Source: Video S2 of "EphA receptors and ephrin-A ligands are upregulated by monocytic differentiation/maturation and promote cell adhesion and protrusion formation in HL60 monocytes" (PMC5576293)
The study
The authors study EphA receptors and ephrin-A ligands, membrane proteins that signal between cells, in monocytes. They use HL60, a human promyelocytic leukaemia line, turned into monocyte-like cells with 1α,25-dihydroxy-vitamin D3 (50 nM, 3 days) plus TNFα (5 ng/mL, last day), and test what EphA and ephrin-A stimulation do to the cells on a surface carrying integrin ligands.

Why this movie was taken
It is the live version of a stripe assay. Treated HL60 cells were plated on a coverslip with ephrin-A1-Fc (which binds EphA receptors) adsorbed in stripes about 0.48 mm wide, then Fc and Matrigel (mainly laminin and type IV collagen) adsorbed over the whole surface. The left side of the field is the ephrin-A1-Fc plus Fc and Matrigel region; the right side is the adjacent control region with Fc and Matrigel only. Phase contrast, no fluorescent marker, one panel. Frames were taken every 2 min for up to 16 h at 37 °C, starting a few minutes after seeding. No clock or scale bar is visible.

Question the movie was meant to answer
How do the cells distribute, move and change shape over time on the ephrin-A1-Fc region compared with the adjacent control region?

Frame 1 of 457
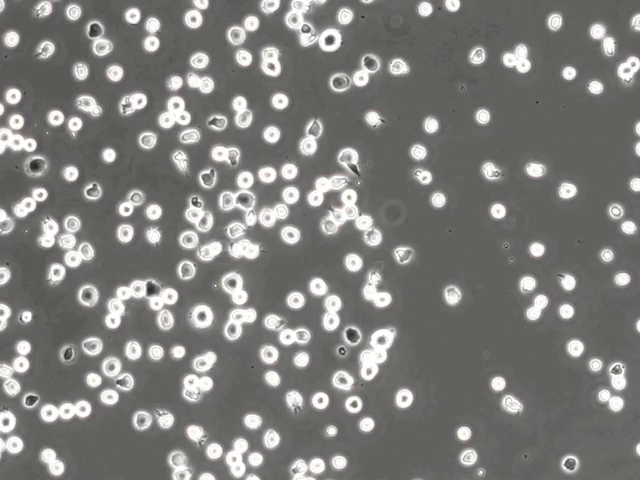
These monocyte-like HL60 cells have only just settled and are choosing, through surface receptors, how firmly to hold a substrate. Differentiated monocytes grip laminin and type IV collagen through integrins, which couple to actin and let a cell flatten, polarise and crawl. EphA receptors are tyrosine kinases that normally bind ephrin-A on a neighbouring cell. Here, immobilised ephrin-A1-Fc stands in for that neighbour, clustering EphA and possibly altering integrin adhesion and Rho-family control of actin. Because Fc and Matrigel cover both regions, the comparison asks what ephrin-A1 adds to integrin-based adhesion and movement.

Most cells are still round and strongly phase-bright, so they are thick and little spread. A minority have begun remodelling actin: some carry spiky or ruffled protrusions, and a few are angular or drawn out into a tail. The dark, compact bodies may be dying cells or flatter ones; one frame cannot say.

Cells are already much denser on the ephrin-A1 region than on the control region, where they lie scattered. Early capture by EphA–ephrin-A1 binding could explain this within minutes, but uneven seeding could too. Rounded and protruding cells occur on both sides, so any difference in spreading or migration has yet to be shown.

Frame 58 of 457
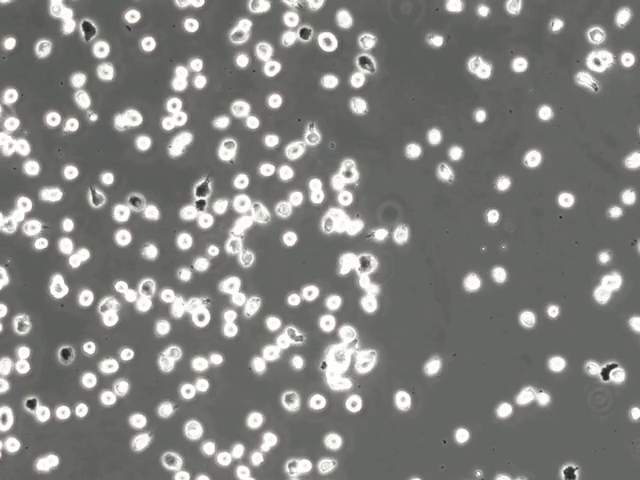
Over these roughly 114 minutes, cells in both regions begin almost still, and the control cells then start to crawl. For about the first hour, the typical 2-minute step is under a tenth of a cell diameter everywhere. By the end, control steps have about doubled: roughly one in five covers more than a quarter of a cell diameter, against one in twenty on ephrin-A1, where rows and small groups keep nearly the same arrangement. Control cells change spacing and partners, often while still compact, with a few briefly elongating. This supports firmer anchorage through EphA–ephrin-A1, directly or via strengthened integrins, although crowding could also restrict movement, and uneven seeding remains possible for the density difference.

Spreading comes early and is only partly sustained. By about 20 minutes, several cells, mostly on ephrin-A1, have flattened into thin, dark shapes, including a large spread area near the border that neighbours then surround. Most of these later thicken and round up, probably as actomyosin contraction outweighs protrusion; a focus change could exaggerate their brightness. A few ragged dark bodies persist in place on both sides and may be flat or dying cells. The density border remains sharp, with no clear net crossing.

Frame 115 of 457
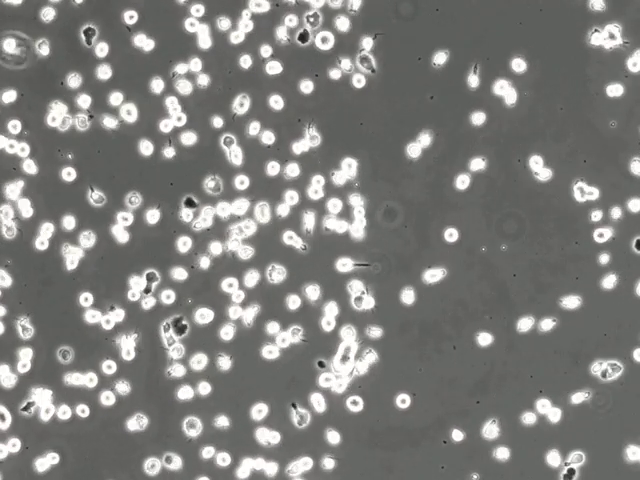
The control cells keep accelerating, so the motility difference between the two regions is now clear. By nearly four hours their typical 2-minute step is about a quarter of a cell diameter, roughly twice that of cells on ephrin-A1, which have also begun to move more. On ephrin-A1, many cells hold their places: the row of three low in the region, a trio higher up and the ring-shaped cluster near the border all survive. Others shift locally or join small groups. Most control cells reshuffle repeatedly while fixed specks stay put, so stage drift is not the cause. Many remain compact, with small thin protrusions pointing in various directions, which fits weakly adhesive, amoeboid crawling. A few are exceptions, such as a round cell just beyond the lower border that has not moved since the start. EphA binding probably adds anchorage on ephrin-A1, though crowding remains an alternative.

Anchored cells still remodel actin. Several on ephrin-A1 carry spikes or tails, and one at the border now has a long, thin process reaching toward the control side, either a probe or a retraction fibre. One cell flattens by about 150 minutes and apparently stays flat. Another dark body has turned paler in place, so not all dark bodies are dead. The density border shows no clear net crossing.

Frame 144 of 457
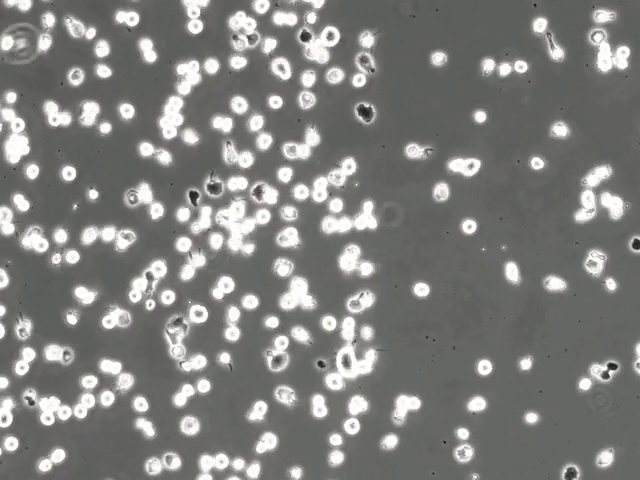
By about 4 h 45 min, control cells that reach the ephrin-A1 border are stopping and spreading there. At about 4 h 20 min a compact, bright cell crawls in from the control side and turns thin and dark within 2 minutes of arriving; it contracts at the same place about 20 minutes later. A second does so at the upper border by about 4 h 42 min, with no neighbour touching it, and is still flat at the end. Such prompt arrest and spreading fits EphA engaging ephrin-A1 and strengthening adhesion, although nothing here reports EphA activity.

Adhesion on ephrin-A1 is still partial. The ring-shaped cluster and several border groups stay put while other small groups rearrange. Two cells near the central crowd become thin and dark, and a large spread cell repeatedly darkens and pales in place, as does a control pair. Such reversals suggest living cells cycling between actin-driven spreading and actomyosin contraction, rather than death.

Elsewhere, control cells exchange partners within about 10 minutes: a compact trio forms and is soon gone, and a larger cluster low in the region disperses, implying weak cell–cell contacts. The long border process disappears within a few minutes, with no crossing by its cell. The density border persists.

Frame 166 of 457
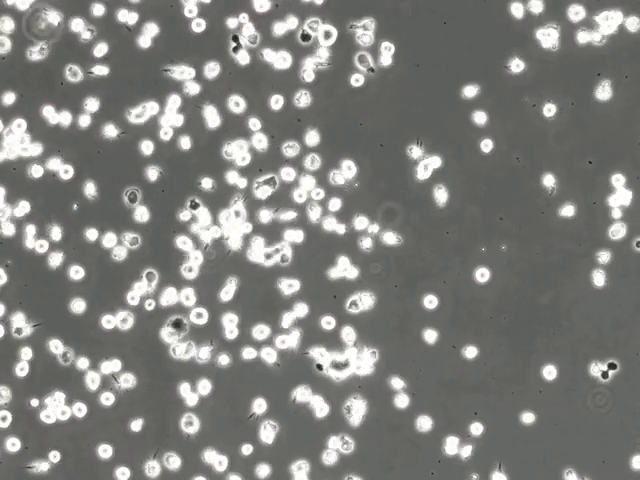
Between about 4 h 45 min and 5 h 30 min, cells on ephrin-A1 gather into tighter groups without losing the regional density difference. The central crowd compacts by about 5 h 15 min and stays compact, with spikes around its edge, while the ring-shaped border group thickens into a larger aggregate. Local crawling plus cell–cell adhesion probably drives this, and high density alone would make such encounters more likely.

A few control cells also attach firmly. One beyond the upper border, at a site occupied since the start, holds its place throughout while its thin process repeatedly points in new directions, as if an adherent cell keeps rebuilding its actin protrusion. A nearby round cell barely moves for over half an hour, then shifts several diameters, suggesting intermittent adhesion. Other control groups keep reforming.

Several dark cells in both regions brighten or disappear, favouring reversible spreading, whereas a dark control pair persists and could be dying. A few border cells sit slightly farther toward the control side, but no sustained crossing is evident.

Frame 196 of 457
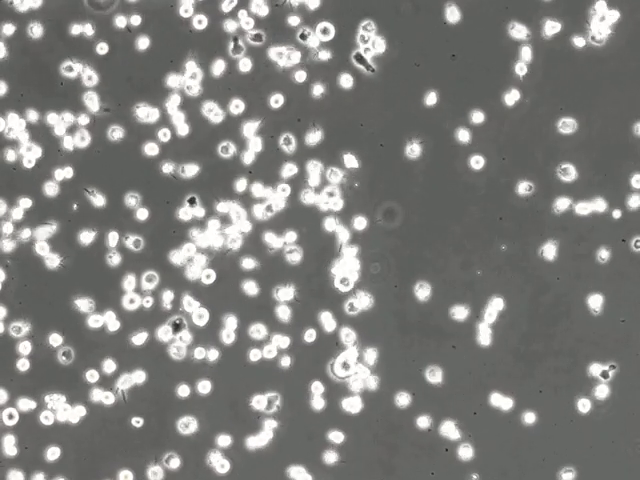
Between about 5 h 30 min and 6 h 30 min, cells along the ephrin-A1 border join into larger clusters. A compact trio gains neighbours by about 5 h 50 min, when one member flattens into a broad, thin sheet facing the control side. The group bristles with spikes 10 minutes later, then draws into a compact, elongated mass. This sequence suggests actin-driven spreading followed by actomyosin contraction, with cell–cell adhesion holding the group together. Anchorage to ephrin-A1 could keep these cells at the edge, but crowding could also promote clustering.

Aggregation is reversible: the central crowd loosens into smaller groups by the end, so its earlier compaction was not lasting. Spreading also varies in duration. One cell under the ring-shaped aggregate is dark for about 10 minutes, then brightens, while an elongated cell higher on the border stays flat for at least 40 minutes.

Control cells keep reshuffling and now form short chains, so clustering is not exclusive to ephrin-A1. The density border persists.

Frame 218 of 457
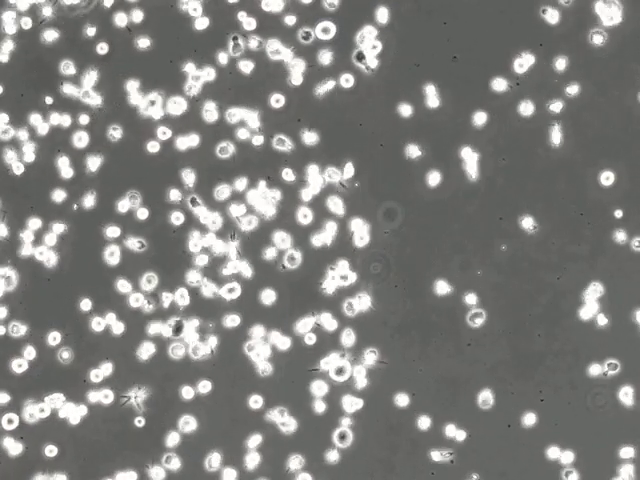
Between about 6 h 30 min and 7 h 15 min, cells on ephrin-A1 keep rebuilding their protrusions while largely staying in their region. Several put out fans of thin, dark processes that change within minutes, and one low in the region ends with processes radiating all around it. These are probably actin-rich protrusions or retraction fibres left as the cell edge withdraws; phase contrast cannot separate them. Extension in all directions suggests adhesion without stable front–rear polarity.

The ring-shaped border aggregate shows a broad, dark spread area by about 7 h, then is compact and bright within about 6 minutes, with spikes still projecting. This again fits reversible spreading and contraction. The elongated border mass above it loosens into smaller groups.

Control chains come apart, consistent with weak cell–cell contacts, but one low control cell or small group also flattens and shows thin processes. The dark control pair pales in place, weakening the earlier suggestion that it was dying. The density border persists.

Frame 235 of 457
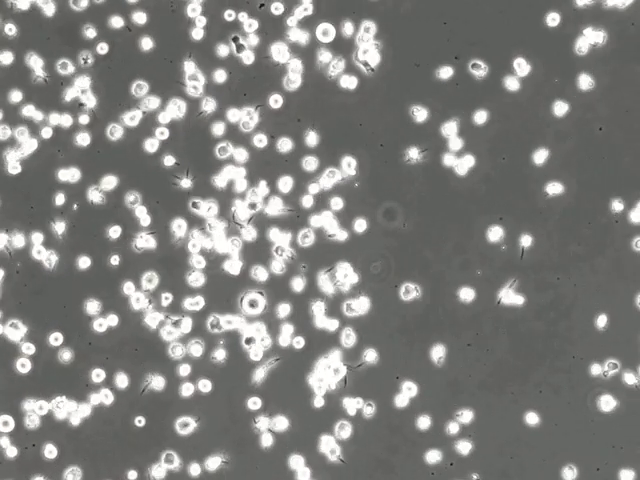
Between about 7 h 15 min and 7 h 50 min, most cells on ephrin-A1 keep cycling between spreading and contraction in place, but the border leaks. A compact cell at the top of the border moves out past the spread group there and is several cell diameters into the control region by about 7 h 40 min. Loss of grip by a rounded cell would explain why it travels while its flat neighbours stay.

The ring-shaped border aggregate opens a dark, flat centre fringed with spikes by about 7 h 30 min, then thickens into a bright mass by the end, with processes still attached. The group at the top of the border stays partly flat for most of the interval before brightening. A cell in the lower crowd darkens and pales repeatedly in place within minutes. Actin-driven protrusion alternating with actomyosin contraction over retained adhesions would explain this.

Control cells can do the same. One holds its position throughout and ends ringed with radiating spikes, while two others put out long or fanned processes. Matrigel alone therefore seems enough for adhesion and protrusion, so ephrin-A1 probably changes how many cells hold on and how firmly, rather than enabling shape change. Most other control cells regroup, and the density border persists.

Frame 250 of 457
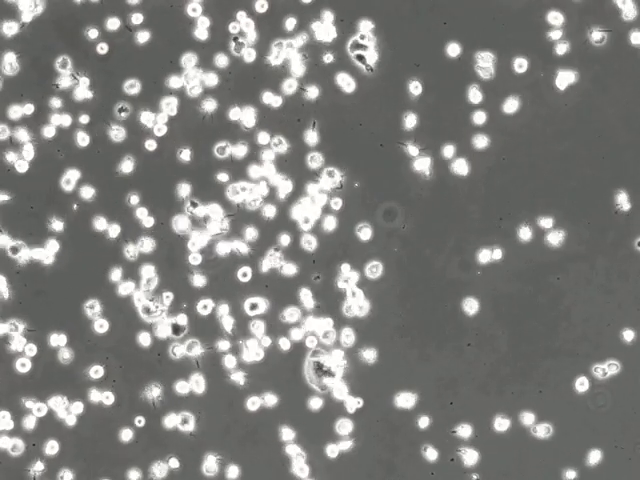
Between about 7 h 50 min and 8 h 20 min, the ring-shaped border aggregate on ephrin-A1 spreads again. Dark flat areas open within about 4 minutes, and by about 8 h a thin sheet with a smooth, curved edge extends back into the ephrin-A1 region. The sheet narrows briefly, then enlarges and is still broad and granular at the end. The smooth margin suggests a lamella driven by branched actin, unlike the spikes seen earlier; whether one large cell or several form it cannot be resolved. The group at the top of the border stays flat throughout, so some spreading now lasts longer than the rapid reversals, as expected if adhesions resist contraction.

Elsewhere on ephrin-A1, a dark cell in the lower crowd still alternates between dark and pale.

On the control side, the spiked cell holds its place and gains a neighbour that has crossed from the ephrin-A1 border over about 15 minutes, so cells do leave ephrin-A1. The fanned processes lower down are gone within 4 minutes. Most other control cells redistribute, and the density border persists.

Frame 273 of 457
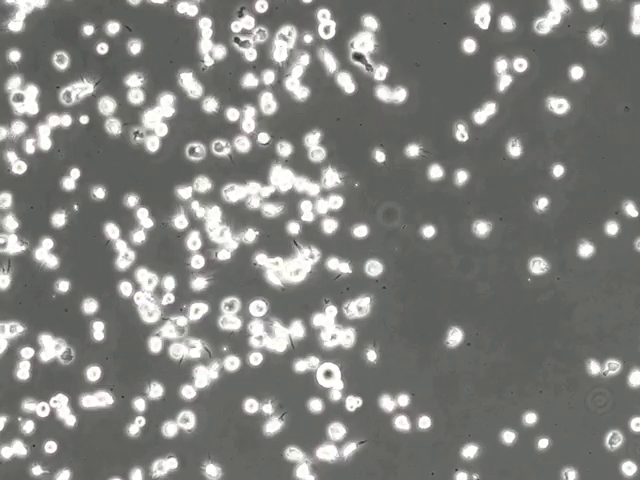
Between about 8 h 20 min and 9 h 5 min, the broad lamella at the ring-shaped border aggregate collapses within 8 minutes. It leaves a round, bright-rimmed cell with a dark centre that stays put to the end, which makes one large cell the likelier source of the sheet. Fast retraction without detachment fits actomyosin contraction over retained adhesions.

Cells also exchange across the border. From about 8 h 40 min a compact, round cell leaves ephrin-A1 and travels more than three cell diameters, steadily outward, in about 18 minutes. Soon after, a control cell moves toward the upper border from the other side. A rounded cell probably has too few adhesions to be held, so ephrin-A1 slows departure without forbidding it.

In the central crowd, separate cells become a tight group with a smooth curved edge and spikes within the last 8 minutes, probably through crawling plus cell–cell adhesion. The dark cell in the lower crowd stays dark for most of the interval, then pales. The group at the top of the border remains partly flat.

On the control side, the spiked cell still holds its place while its neighbour leaves. A short-lived cluster with dark processes disperses within 8 minutes. The density border persists.

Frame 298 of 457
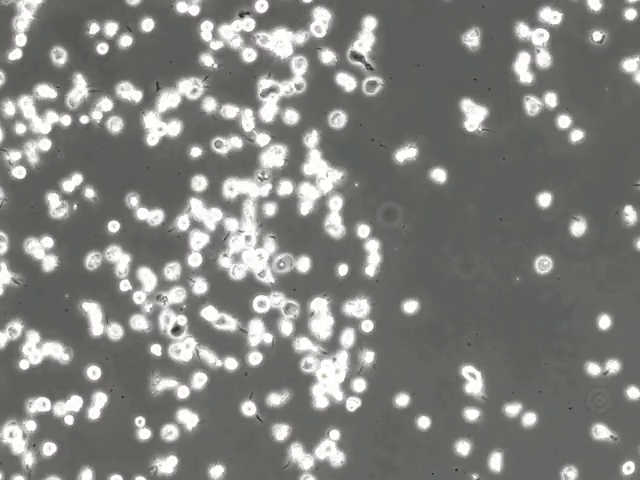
Between about 9 h 5 min and 9 h 55 min, the central group on ephrin-A1 remodels as a collective. It loses its smooth curved edge within about 8 minutes, then narrows and grows dark spikes. By about 9 h 30 min its cells are drawn out in streaks, and some then gather with neighbours farther from the border. Tension through cell–cell contacts and retained adhesions probably stretches the cells before they round up. Lower down, the round cell with the dark centre thickens by about 9 h 20 min and is taken up in a growing border aggregate.

Anchorage is again incomplete in both directions. A control cell reaches ephrin-A1 at the upper border and flattens into a ring by about 9 h 20 min, while a lone round cell leaves the lower border between about 9 h 30 min and 9 h 50 min. One granular, dark-spotted body also travels steadily toward the border over about three cell diameters; it may be crawling, or a dying cell carried along. The dark cell in the lower crowd stays dark for about 30 minutes.

On the control side, the spiked cell still holds its place, now with a neighbour. Farther out, a cell that had been crawling stops at about 9 h 40 min and becomes round, thin and still, so firm attachment can also begin late on Matrigel alone. The density difference persists.

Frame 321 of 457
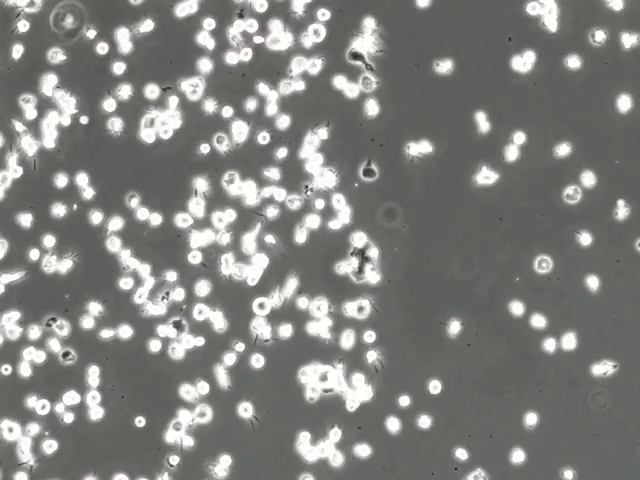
Between about 9 h 55 min and 10 h 40 min, control cells arriving at the ephrin-A1 border spread almost at once. Two compact cells first leave the border, and by about 10 h 15 min they have joined others in a control cluster a few cell diameters out. The cluster then returns, and by about 10 h 26 min, within minutes of reaching the border, it has opened a flattened area beside a drawn-out cell with a long thin process. By the end its dark centre is ringed by bright cells. Higher up, a compact cell that had lain beside the spiked control cell reaches the border and turns dark and flat within about 2 minutes, then barely moves. The same cells being compact on Matrigel and spread at the border fits an adhesive signal from ephrin-A1, though contact with border cells could help the cluster.

The central group briefly fuses into a smooth-edged mass, then breaks up within about 8 minutes. The dark-spotted body advances, then stalls among border cells, so passive carriage remains plausible.

On the control side, the spiked cell and the thin round cell stay in place; most others redistribute, and the density difference persists.

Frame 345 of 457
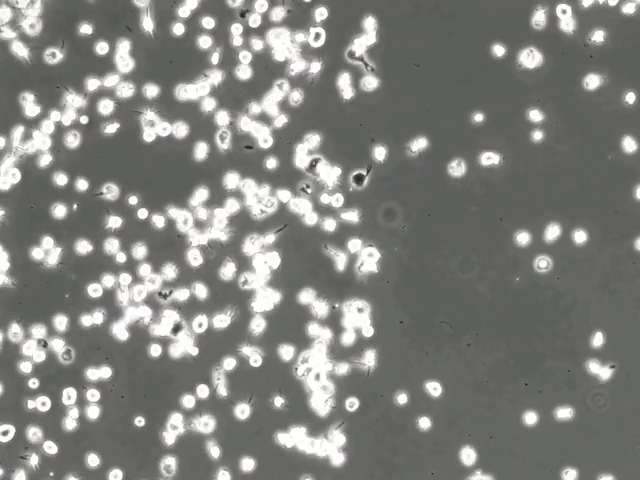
Between about 10 h 40 min and 11 h 28 min, cells on ephrin-A1 repeat cycles of spreading and contraction over fixed sites. The newly formed border group starts narrowing its dark, flat centre within about 16 minutes and ends compact and bright. The larger aggregate below opens into a smooth oval by about 11 h 12 min; eight minutes later it is spiky and streaked, then it thickens. Actomyosin tension on retained adhesions and cell–cell contacts probably drives both collapses.

A round, dark-centred cell farther in holds still for over 30 minutes, then is drawn out and merges into a bright group, so firm attachment remains reversible. The dark border cell shifts slightly inward and grows a process. A compact cell from the ephrin-A1 side, having strayed about two cell diameters onto the control surface, turns back and is beside the dark cell by about 11 h 15 min. Crossing is therefore not always permanent, as expected if adhesion is easier to regain on ephrin-A1.

On the control side, the spiked cell, the thin round cell and at least two round cells near the border stay put, while most others redistribute. Adhesion there is a minority state rather than absent, and the density difference persists.

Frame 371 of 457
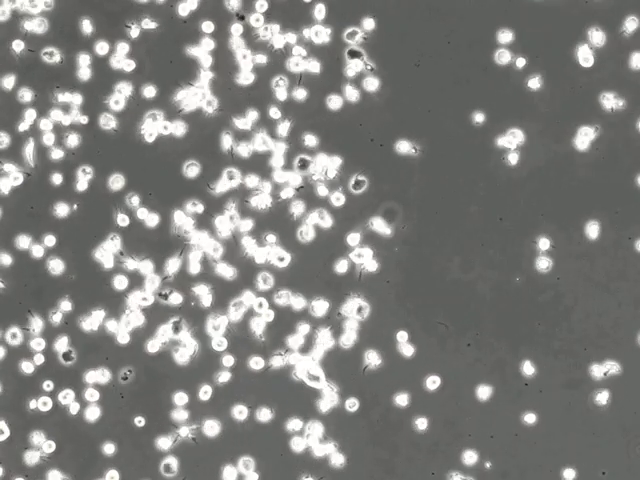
Between about 11 h 28 min and 12 h 20 min, cells on ephrin-A1 keep remodelling over retained adhesions. In the lower border aggregate, a smooth-edged, ring-like cell is open by 11 h 36 min and persists for nearly 30 minutes. It is less distinct by 12 h 12 min, and a drawn-out oval occupies the same site at the end. Protrusion and actomyosin contraction thus probably alternate without full detachment. The dark border cell pales, darkens and pales again in place, so its darkness reflects reversible flattening rather than death.

The central crowd regroups within minutes: one cluster opens a dark centre, is pulled into a spindle, then joins streaked chains, probably stretched by tension through cell–cell contacts.

Some border cells move out. Beside the dark cell a compact cell leaves early in the interval, and two cells from a lower border group extend outward at about 11 h 55 min and settle as a pair just beyond it. A fourth strays about a cell diameter and has turned back by the end. On the control side, the spiked cell keeps its place, the thin round cell gains a neighbour, and a long, thin, process-like structure near a low cell is gone within 10 minutes. The density border persists.

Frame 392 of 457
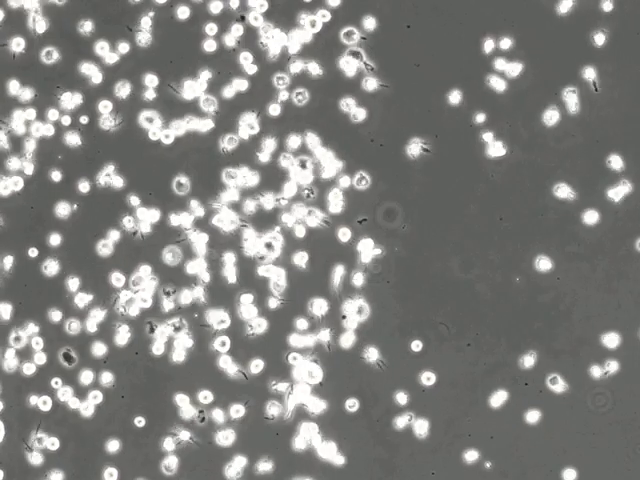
Between about 12 h 20 min and 13 h, cells on ephrin-A1 keep cycling between spreading and contraction over retained adhesions. In the lower border aggregate, ring-like openings form and close several times within minutes, and two stacked rings are open by about 13 h. In the next frame the mass is bright again, so actomyosin contraction can close a spread area without detaching it. At the upper border, a flat, dark cell keeps a process directed toward the control side before thickening, without crossing.

A dark-spotted body in the lower crowd travels nearly four cell diameters toward the border in uneven steps, as a similar one did earlier. It may be crawling or, if dying, moved by neighbours. The dark cell farther from the border stays put.

On the control side, the thin round cell loses its neighbour within 8 minutes but remains attached. The spiked cell beyond the upper border still holds its place, and its radiating processes change from frame to frame. Of the pair that left the lower border, one cell moves off and the other stays as a still, round cell. The border cell that had strayed outward rejoins its neighbours within about 15 minutes. Most other control cells redistribute, and the density border persists.

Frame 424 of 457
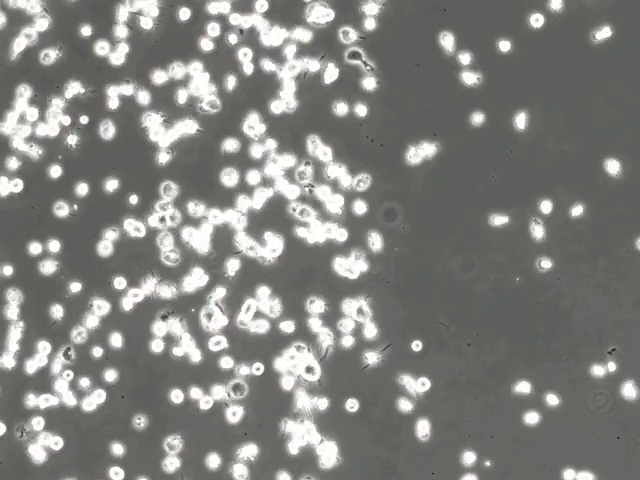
Between about 13 h and 14 h 5 min, cells on ephrin-A1 remain anchored while changing shape, and one spreads for much longer than its neighbours. The upper border cell flattens again within 10 minutes and stays dark for most of the hour, its process still pointing toward the control side without the body following. A lower border cell keeps its place but ends with long processes on opposite sides, so protrusion probably continues without the polarity needed for net crawling. In the central crowd, a ring of cells opens a dark centre for about 10 minutes, grows spikes, then becomes a curved chain, probably under contractile tension.

A ragged dark body emerges at the ephrin-A1 border and drifts almost straight across the control region at about half a cell diameter every 2 minutes, while the settled cells there stay put. It is more likely dead material carried by fluid than a cell migrating out.

On the control side, the thin round cell persists, and the spiked cell beyond the upper border gains neighbours. The density border remains.

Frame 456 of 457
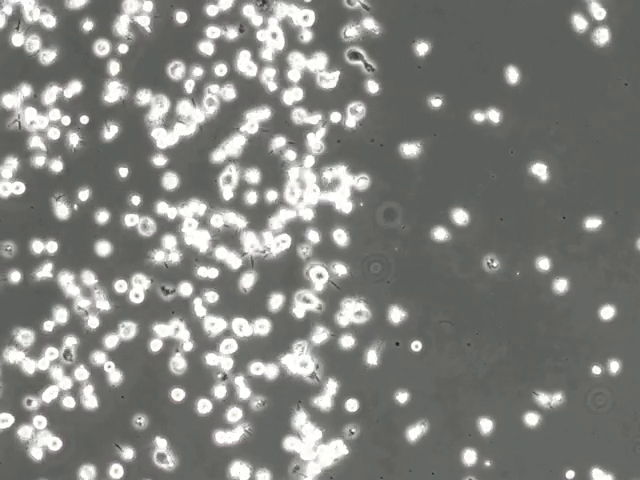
Between about 14 h 5 min and 15 h 10 min, cells on ephrin-A1 keep rearranging locally, but a few still cross the border. A round cell leaves between about 14 h 10 min and 14 h 25 min, moving steadily outward. A speckled body emerges from the border at about 14 h 50 min and is seven cell diameters into the control region by the end; its nearly straight path could be crawling or passive drift, and it may be dying. In the other direction, a control cell joins the upper border at about 14 h 50 min, and a flat, dark cell appears there within minutes, though neighbours prevent a firm match. Retained adhesion probably still limits how many leave.

A round cell in the central crowd stays put, develops a dark centre within 10 minutes, then gains neighbours and ends as a drawn-out oval. A spread, dark-centred cell appears among the border cells within 10 minutes and largely persists. Another in the upper crowd is dark only briefly. The upper border cell keeps almost the same flat outline and process throughout, which could mean stable adhesion, lost actin turnover or death.

On the control side, the thin round cell, the spiked cell and a small round one near the border hold, while most others redistribute.

The density border has lasted over 15 hours, consistent with EphA–ephrin-A1 strengthening anchorage, though initial seeding and crowding remain alternatives.

